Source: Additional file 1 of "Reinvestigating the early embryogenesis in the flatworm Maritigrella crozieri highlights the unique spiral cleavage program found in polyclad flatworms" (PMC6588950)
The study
The authors use live imaging and 3D reconstructions of embryos to describe the early cell divisions of this marine flatworm and compare them with the standard spiral cleavage pattern of related animals.

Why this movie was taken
It is part of the basic description of early cleavage and covers the third cleavage, which starts from the four-cell stage. The embryo is naked (egg shell absent) and was injected with mRNA for H2B-GFP, a histone marker that labels nuclei (bright in greyscale). It was filmed with an OpenSPIM light-sheet microscope; embryos were mounted in low-percentage agarose in a plastic tube. There is one panel. The caption gives 50 min of recording; the study's stacks of 40–70 slices were taken every 1–3 min. A clock is printed in the frames; it reads 1 min in both the first and last frames, so the file may loop or play back. Scale bar 50 µm. The viewing side, and whether frames are slices or projections, are not stated.

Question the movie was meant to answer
How do the nuclei, the cell shapes and the arrangement of the cells change during the third cleavage?

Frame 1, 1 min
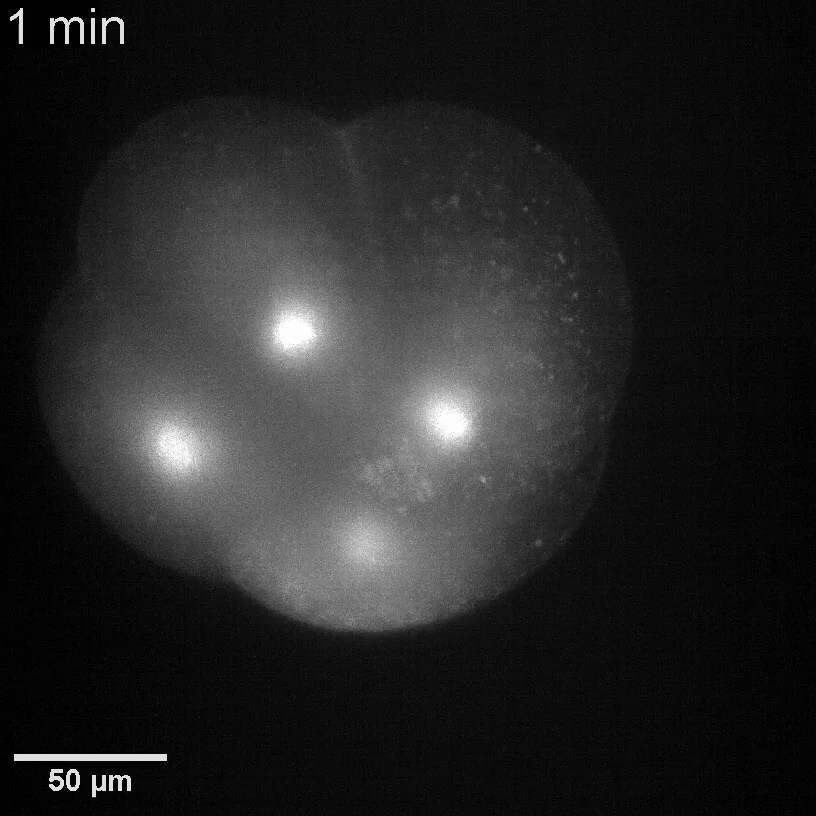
This is a four-cell flatworm embryo, with four large, yolky blastomeres pressed together, each holding one nucleus. The injected mRNA is being translated, and the resulting H2B-GFP enters chromatin, so the label follows the chromosomes through the cycle; cell outlines show only through faint cytoplasmic signal.

In spiral-cleaving embryos generally, the third division runs obliquely to the animal–vegetal axis. Each spindle is tilted and usually sits toward the animal pole, so each cell buds a micromere toward that pole and keeps a larger macromere. The micromeres come to lie over the furrows between macromeres, typically shifted clockwise seen from the animal side. The movie can test whether this polyclad follows that pattern, how synchronously its cells divide, and how they change shape.

At this point the embryo has not begun visible chromosome separation. Four single, compact chromatin masses are present, with no sister pairs, and the blastomeres bulge outward between clefts left by earlier cleavages. The chromatin is too blurred to tell interphase from early mitosis. One mass is dimmer and more diffuse, probably because it lies deeper, though less condensed chromatin is possible. The granules in one region of the embryo are probably yolk or other cytoplasmic inclusions.

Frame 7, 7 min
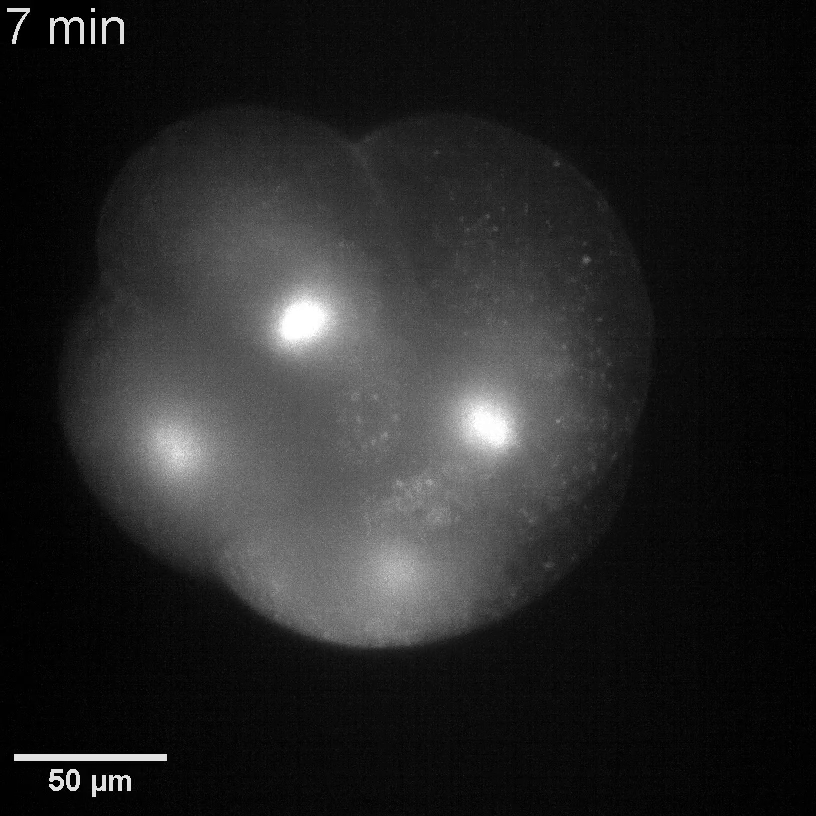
The four cells are carrying their chromatin away from the shared central contacts. All four masses move outward over the six minutes by roughly 6–8 µm after drift, and all six gaps between them widen steadily by about 4–14 µm, while the embryo keeps its width; drift of the embryo alone could not do this. Microtubule asters pulling on the nuclei are the likely force, as in other cleaving embryos, and would centre each nucleus in its cell, although tubulin is unlabelled here. Rounding or tilting of the cells could contribute. The cleft beside the faint-mass cell also shifts clockwise by about 7°, while the one at the two-lobed side hardly moves, so that cell may be reshaping or tilting.

The two brightest masses become oval by 7 min, with their long axes at different angles. They show no ragged chromosome arms, which fits nuclei, but blur and saturation limit this reading. No sister pairs or new furrows are visible. The dimming of the other two probably reflects depth, so it does not show asynchrony.

A loose ring of granules appears at the centre, between the chromatin masses. Another layer entering focus is as likely as inclusions gathering there.

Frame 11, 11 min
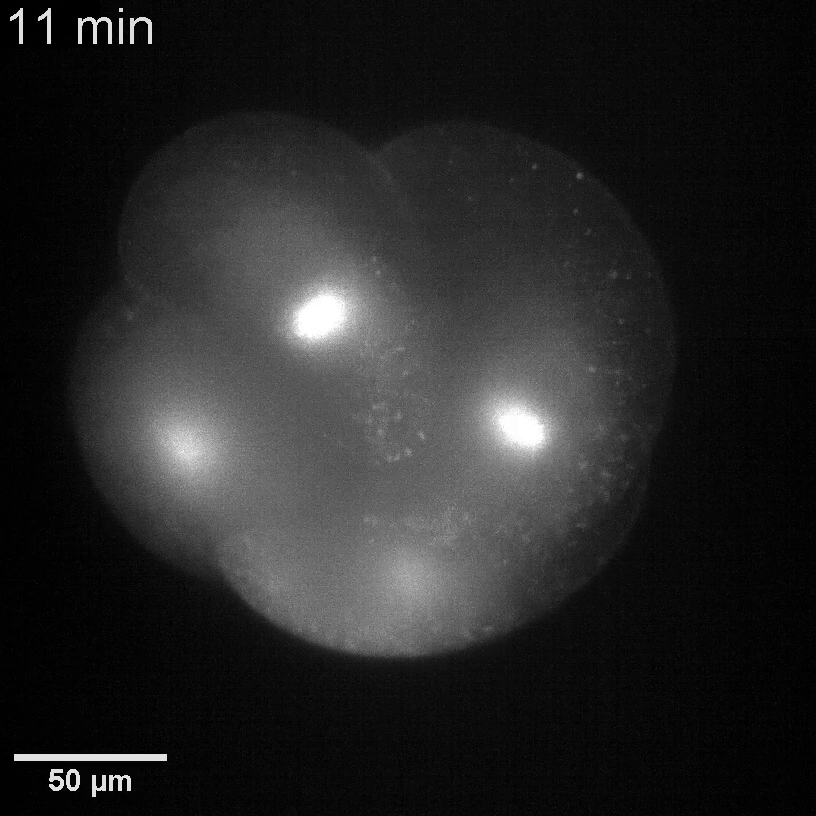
The four-cell embryo keeps spacing out its undivided chromatin, and no cell is visibly dividing. All six gaps between the H2B-GFP masses widen by about 2–7 µm from 7 to 11 min. The mass in the large granule-rich region contributes most, moving about 6 µm outward after drift, which fits a nucleus still being positioned by its asters. The cell at the deepest clefts looks slightly rounder, possibly from cortical tension, or from tilting.

The two bright masses stay in one piece and become only slightly more oval, each with its own steady tilt. Smooth ovals of this kind fit nuclei in late interphase or prophase, and in this species about three hours separate successive early cleavages (PMC2876153), so most of the cycle is spent outside mitosis. Blur and saturation still prevent me from excluding condensed chromosomes, so the long axis cannot be read as a spindle axis. No second mass or cleavage furrow is visible in any cell.

The central granule ring fades and returns within minutes, so changing focus is likelier than gathering inclusions.

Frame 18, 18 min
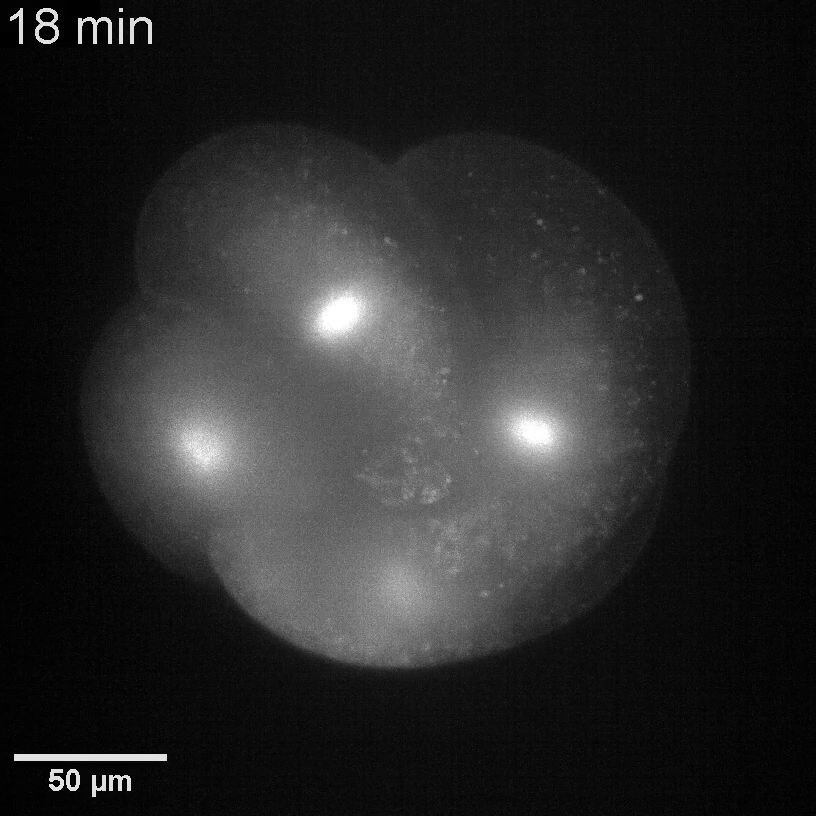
The four cells still hold undivided chromatin, and their nuclei no longer spread evenly. After allowing for drift, the faint H2B-GFP mass moves about 7 µm clockwise and the mass nearest the two-lobed side about 5 µm, while the other two shift only 2–3 µm. The faint mass thereby gains about 6 µm from the granule-rich cell's mass. The cleft beside the faint-mass cell also swings about 4° clockwise, so that blastomere may be reshaping or tilting and carrying its nucleus along.

All four masses stay single for these seven minutes, and the two brightest keep their oval shape and opposing tilts without lengthening further. Anaphase in cleaving embryos usually pulls sisters apart within a few minutes, so no separation is under way. Late interphase or prophase nuclei fit, and condensed chromosomes not yet aligned are possible; the label cannot separate these here. Brightness of single masses flickers between stacks, so it says nothing about cell-cycle stage.

Granules now persist in two patches near the central contacts, split by a darker gap that is probably a cell boundary. They may be cortical inclusions, though focus still matters. No furrow has formed.

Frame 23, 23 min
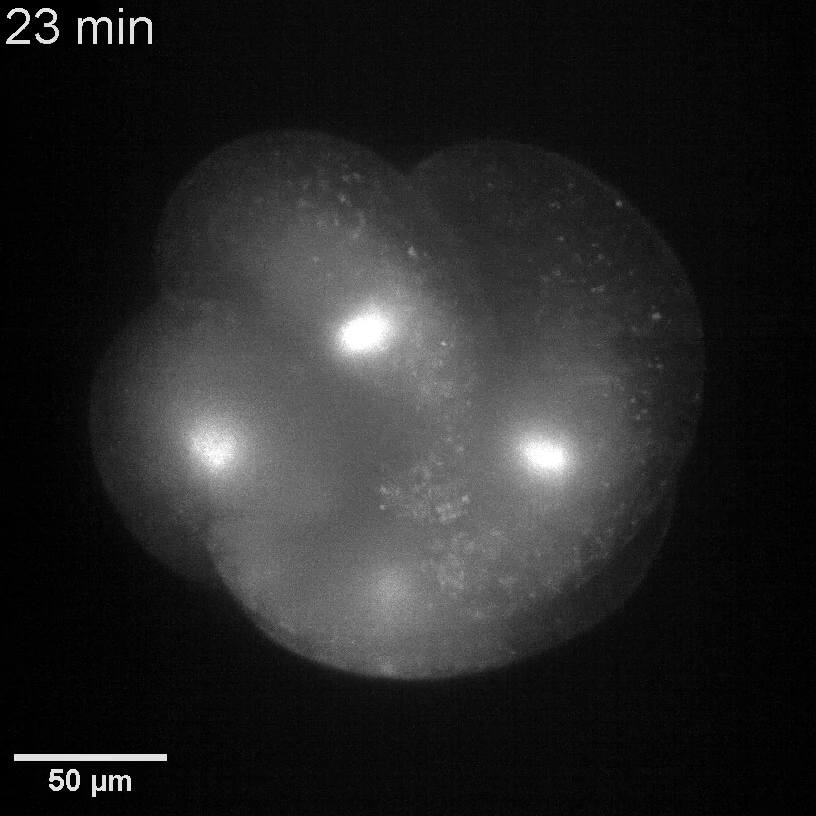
The four cells still hold undivided chromatin, but all of it has begun to shift in a shared direction, which may be an early part of the spiral twist. Once drift is allowed for, all four H2B-GFP masses turn clockwise around their common centre by about 4–7°, building gradually, unlike the uneven movement before. The mass nearest the two-lobed side also draws about 4 µm inward and turns its long axis by roughly 10° the same way. The clefts between cells shift clockwise by only about 1–3°, so whole-embryo turning or tilting probably explains part of the movement.

In dextral pond snails, the cells deform and the spindles tilt with one handedness at the third cleavage. The deformation depends on actin, comes first and grows stronger when the spindle is prevented from forming, and the sinistral strain lacks it (PMC5052593). A cortical actin twist is therefore one possible source here, but actin is unlabelled. Because the viewing side is unknown, and raw images from this group's microscope can be mirror images (PMC4929743), clockwise here cannot yet be called dexiotropic.

No sister masses or furrows appear. The granule patches persist and move largely with the embryo, fitting inclusions anchored near cell contacts.

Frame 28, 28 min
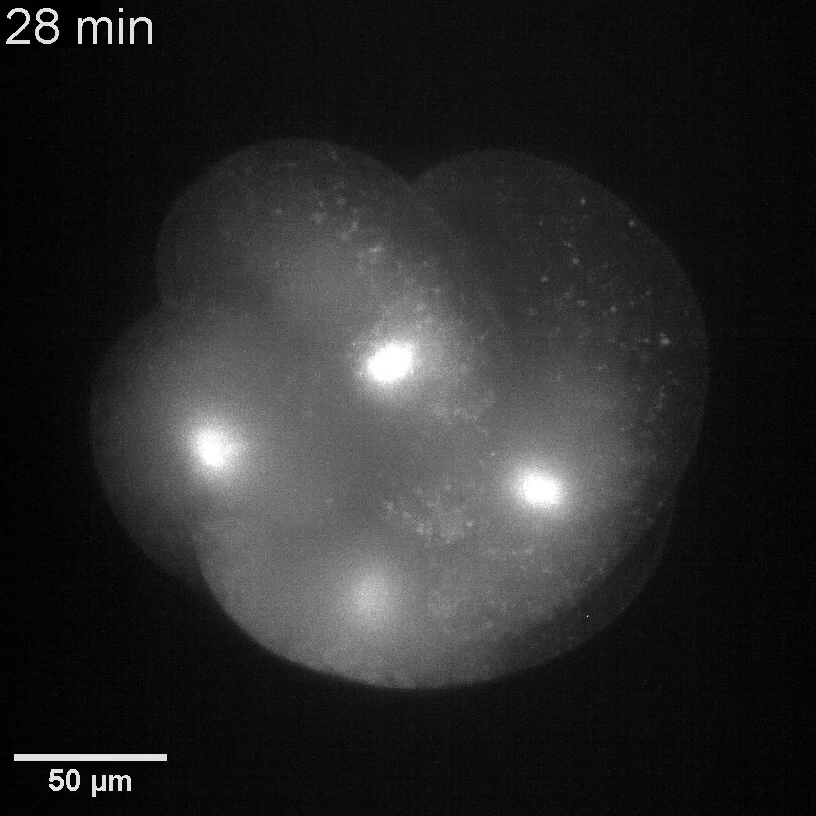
The four blastomeres are still swinging their chromatin in one shared rotational direction, and one pair has also started to draw together. After allowing for drift, all four H2B-GFP masses move clockwise by roughly 3–10 µm, while most clefts hardly shift and the central granules mostly keep their place; only the cleft beside the faint-mass cell moves, by about 5°. Rigid turning of the whole embryo therefore cannot explain it all, although tilting could contribute. The mass nearest the two-lobed side moves inward as well, so its gap to the faint mass closes by about 8 µm.

The cells do not move in step: the mass in the granule-rich cell shifts mainly before 26 min, the one nearest the two-lobed side mainly after 25 min, and the left-hand cell's barely moves. Astral pulling with handed cortical flow could carry the nuclei or spindles; neither is visible.

The mass nearest the two-lobed side also becomes rounder and looser at its edge, perhaps as its nuclear envelope opens and its chromosomes condense, although tilting could look similar. No sisters or furrow appear. The faintest mass brightens, possibly by rising toward focus.

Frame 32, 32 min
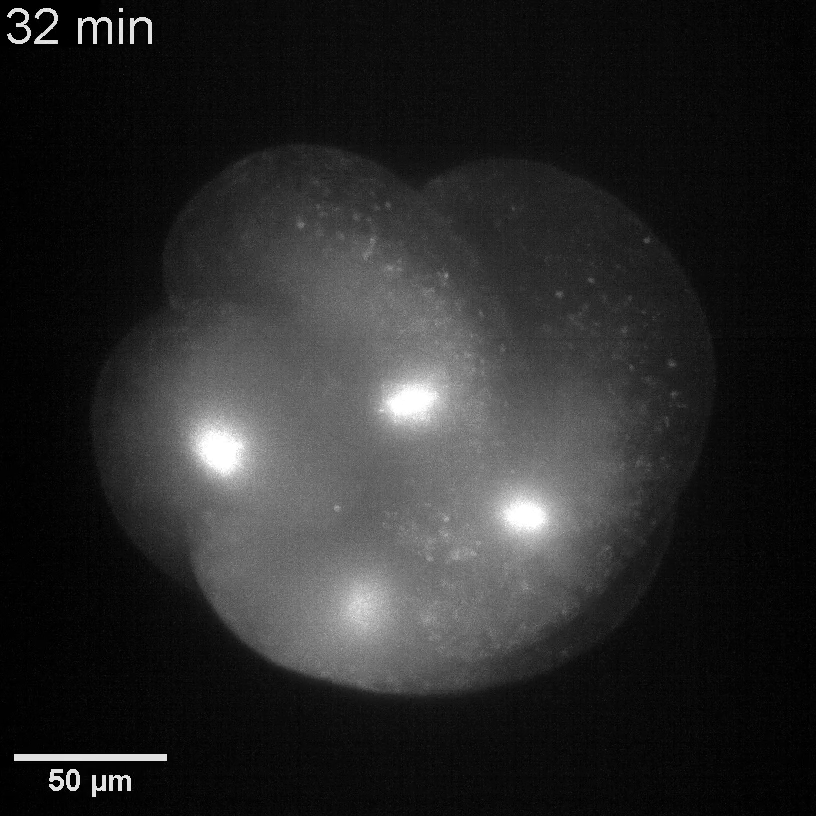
The cell nearest the two-lobed side is drawing its chromatin further inward, while the others go on shifting mainly clockwise, as if each were placing its spindle or nucleus before dividing. After allowing for drift, the mass nearest the two-lobed side travels about 12 µm, mostly by 30 min and then slowing. The one in the granule-rich cell moves about 8 µm more steadily, bringing this pair roughly 11 µm closer together. The faint mass shifts clockwise by only about 4 µm and the left-hand one barely moves. The lower granule patch stays nearly in place, so this is not simply the embryo turning.

If the centre is a pole, off-centre placement would suit unequal division; astral pulling is the probable cause. Tilting of the cells could contribute.

By 32 min the mass nearest the two-lobed side has narrowed into a bar with a ragged end, which fits condensed chromosomes aligning on a plate, so this cell at least is probably in mitosis. There are still no sister masses or furrows.

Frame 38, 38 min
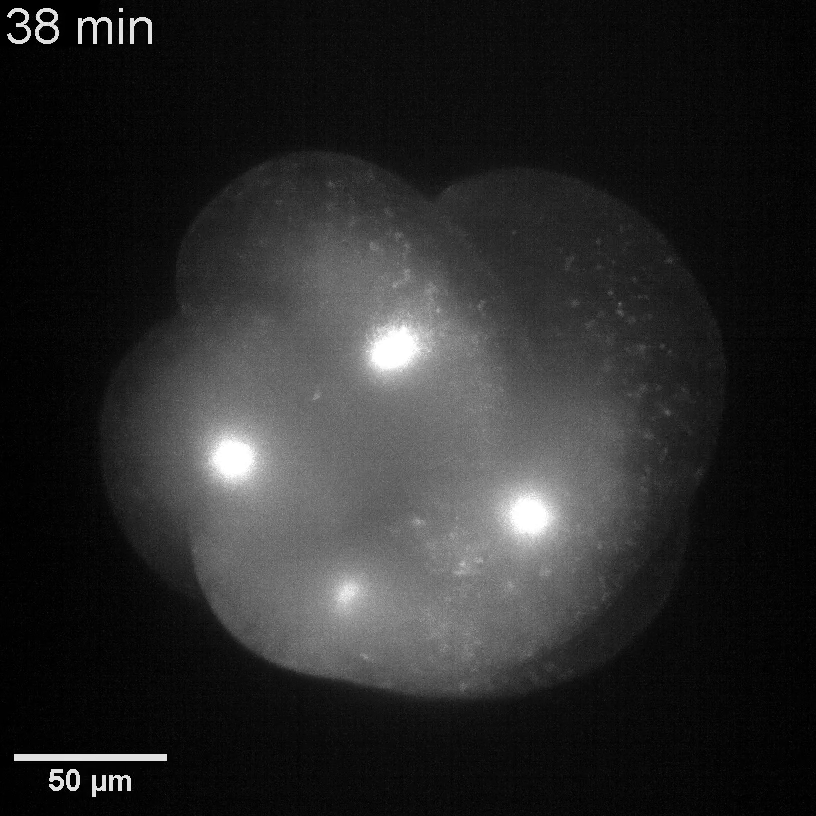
The cell nearest the two-lobed side is now repositioning its chromosomes on its own, reversing its inward course. After allowing for drift, its H2B-GFP mass travels steadily outward by about 20 µm, nearly at right angles to its long axis, and the other two bright masses shift only about 1–4 µm. The gap to the granule-rich cell's mass widens by about 17 µm, so my earlier idea that these two were settling near the central contacts for unequal division no longer holds. Uneven astral pulling could slide the spindle this way, though tilting of the cell is possible. The faint mass instead continues clockwise and inward by about 10 µm, mostly after 35 min.

The moving mass keeps a ragged oval outline while turning by roughly 15°, which fits a metaphase plate seen nearly edge-on. The left-hand and granule-rich masses lose their oval shape and are round by 38 min. Plates turning toward the viewer or sisters just beginning to part could both do this, and saturation prevents a choice.

The faint mass sharpens into a small, compact spot at 37–38 min, from rising into focus, condensation or early separation. No sister pair or new furrow is visible, but anaphase along the depth axis could hide one.

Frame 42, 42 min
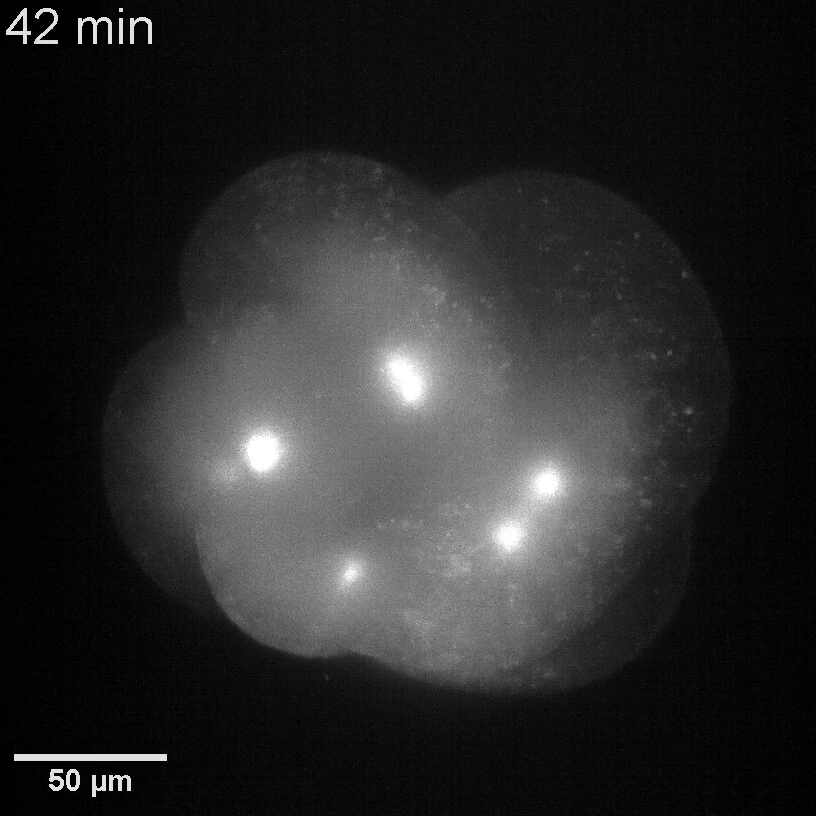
At least two of the four cells, and probably more, have now entered anaphase. In the granule-rich cell the H2B-GFP mass stretches at 40 min, becomes a dumbbell at 41 and is two compact sets about 20 µm apart by 42, so spindle elongation probably adds to kinetochore pulling. The left-hand cell starts at least as early and seems to divide partly along depth: its mass lengthens at 39 min, and at 40 a faint second patch appears on its outer side, along that same line, while the bright set moves inward by roughly 8 µm. The cell nearest the two-lobed side follows at about 42 min, its chromatin lengthening nearly at right angles to its former oval, as expected when sisters leave a plate. The faint mass stays single, but could hide a deeper partner.

The cells are thus offset by a minute or two. The spindle in the granule-rich cell lies steeply oblique to the line from the embryo's centre, though handedness stays open without a known pole. In the faint-mass cell, a margin that was smooth until 38 min indents by about 1 µm at 39 and 2 µm by 42. This is probably a starting cleavage furrow and suggests that cell is dividing too, though an older cleft coming into view is possible. No cell has visibly finished cytokinesis.

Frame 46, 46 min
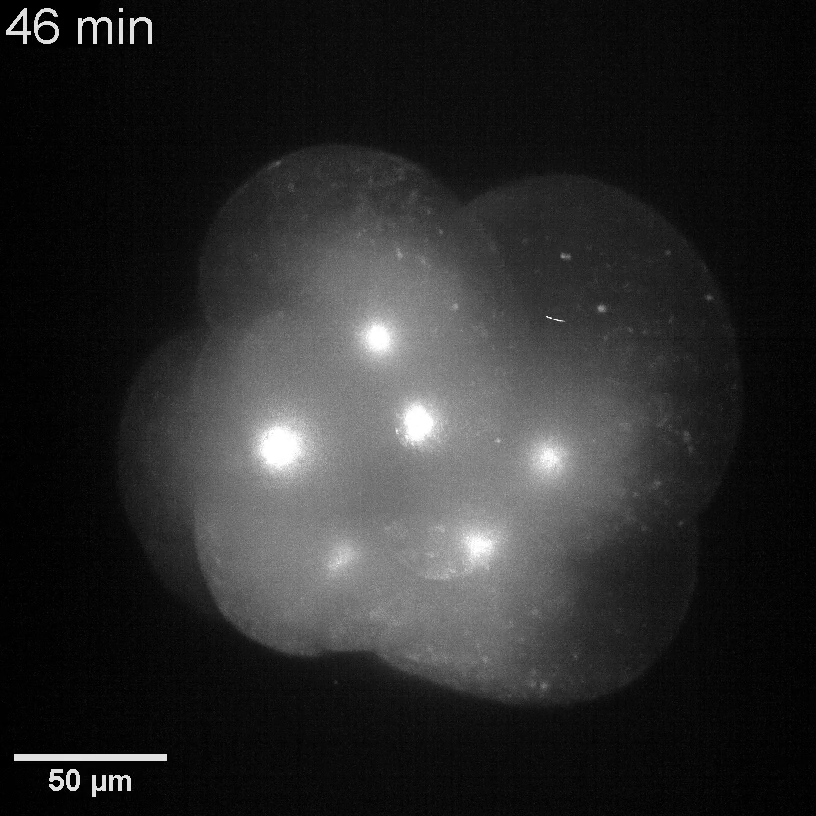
The embryo is carrying anaphase through in at least two cells, and its cells are beginning to round apart while sister chromosome sets sort into an inner and an outer group. In the cell nearest the two-lobed side, the H2B-GFP sets part steadily to about 31 µm. Those in the granule-rich cell reach about 37 µm, slowing after 45 min, so spindle elongation is probably nearing its end there.

The inner sets, the left-hand bright set and the faint mass now form a rough square with 42–46 µm sides. In the two clear pairs, each inner set lies clockwise of its outer partner around that square's centre, so the spindles are oblique to it. If the inner sets belong to micromeres seen from the animal pole, and the image is not mirrored, this is the dexiotropic twist described for polyclads (PMC3379954).

The outline becomes more lobed. Bright near-side cytoplasm that overlay a deeper lobe beside the granule-rich cell draws back by about 12 µm, the cleft there deepens by about 4 µm, and the indentation beside the faint mass doubles to about 4 µm. A curved edge sharpens beside the granule patch, and a rounded contour emerges over the left-hand lobe. These are probably emerging daughter-cell margins, though focus could contribute; completed cytokinesis is not evident. The faint mass blurs without a visible partner.

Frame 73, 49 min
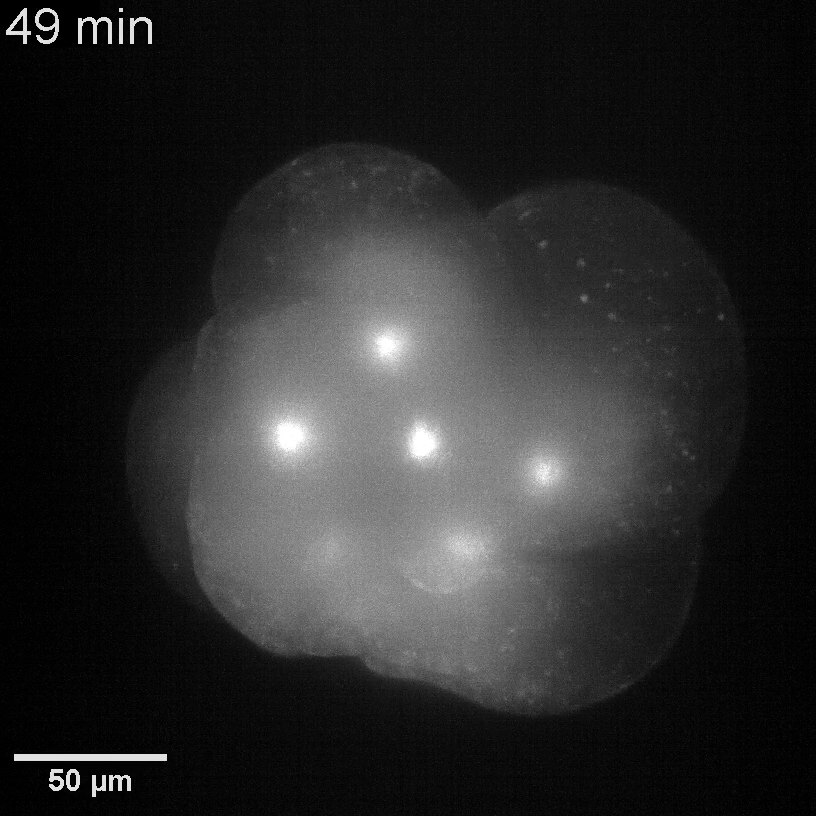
The embryo is finishing chromosome separation, and its four inner sister sets settle into a clockwise-twisted quartet. In the two clear pairs, the H2B-GFP sets stay about 33–36 µm apart, so spindle elongation has essentially ended, as expected in late anaphase or telophase. The inner quartet turns clockwise by very roughly 9° on average, while the clefts turn about 0–5°. Most of this could be whole-embryo rotation, with a small extra twist possible.

The authors' arrows, added at 50 min, run from outer to inner in all four cells with the same clockwise lean. They support a shared oblique division, dexiotropic if this is the animal side and the image is not mirrored, as raw images from this group's microscope can be (PMC4929743). The faint set's partner remains unseen. That set and the inner one beside the granules blur, from decondensing chromatin or sinking out of focus.

The deeper lobe beside the granule-rich cell is now fully exposed, with a dark, nearly straight boundary between them. The curved edge by the granules persists, probably a micromere margin, and small rounded protrusions appear near the left-hand cleft at 49–50 min, possibly blebs, which are common in early polyclad embryos (PMC3379954). Completed cytokinesis is unproven. The movie now replays backward from 50 min, so any apparent re-merging of sister sets from here is not biology.

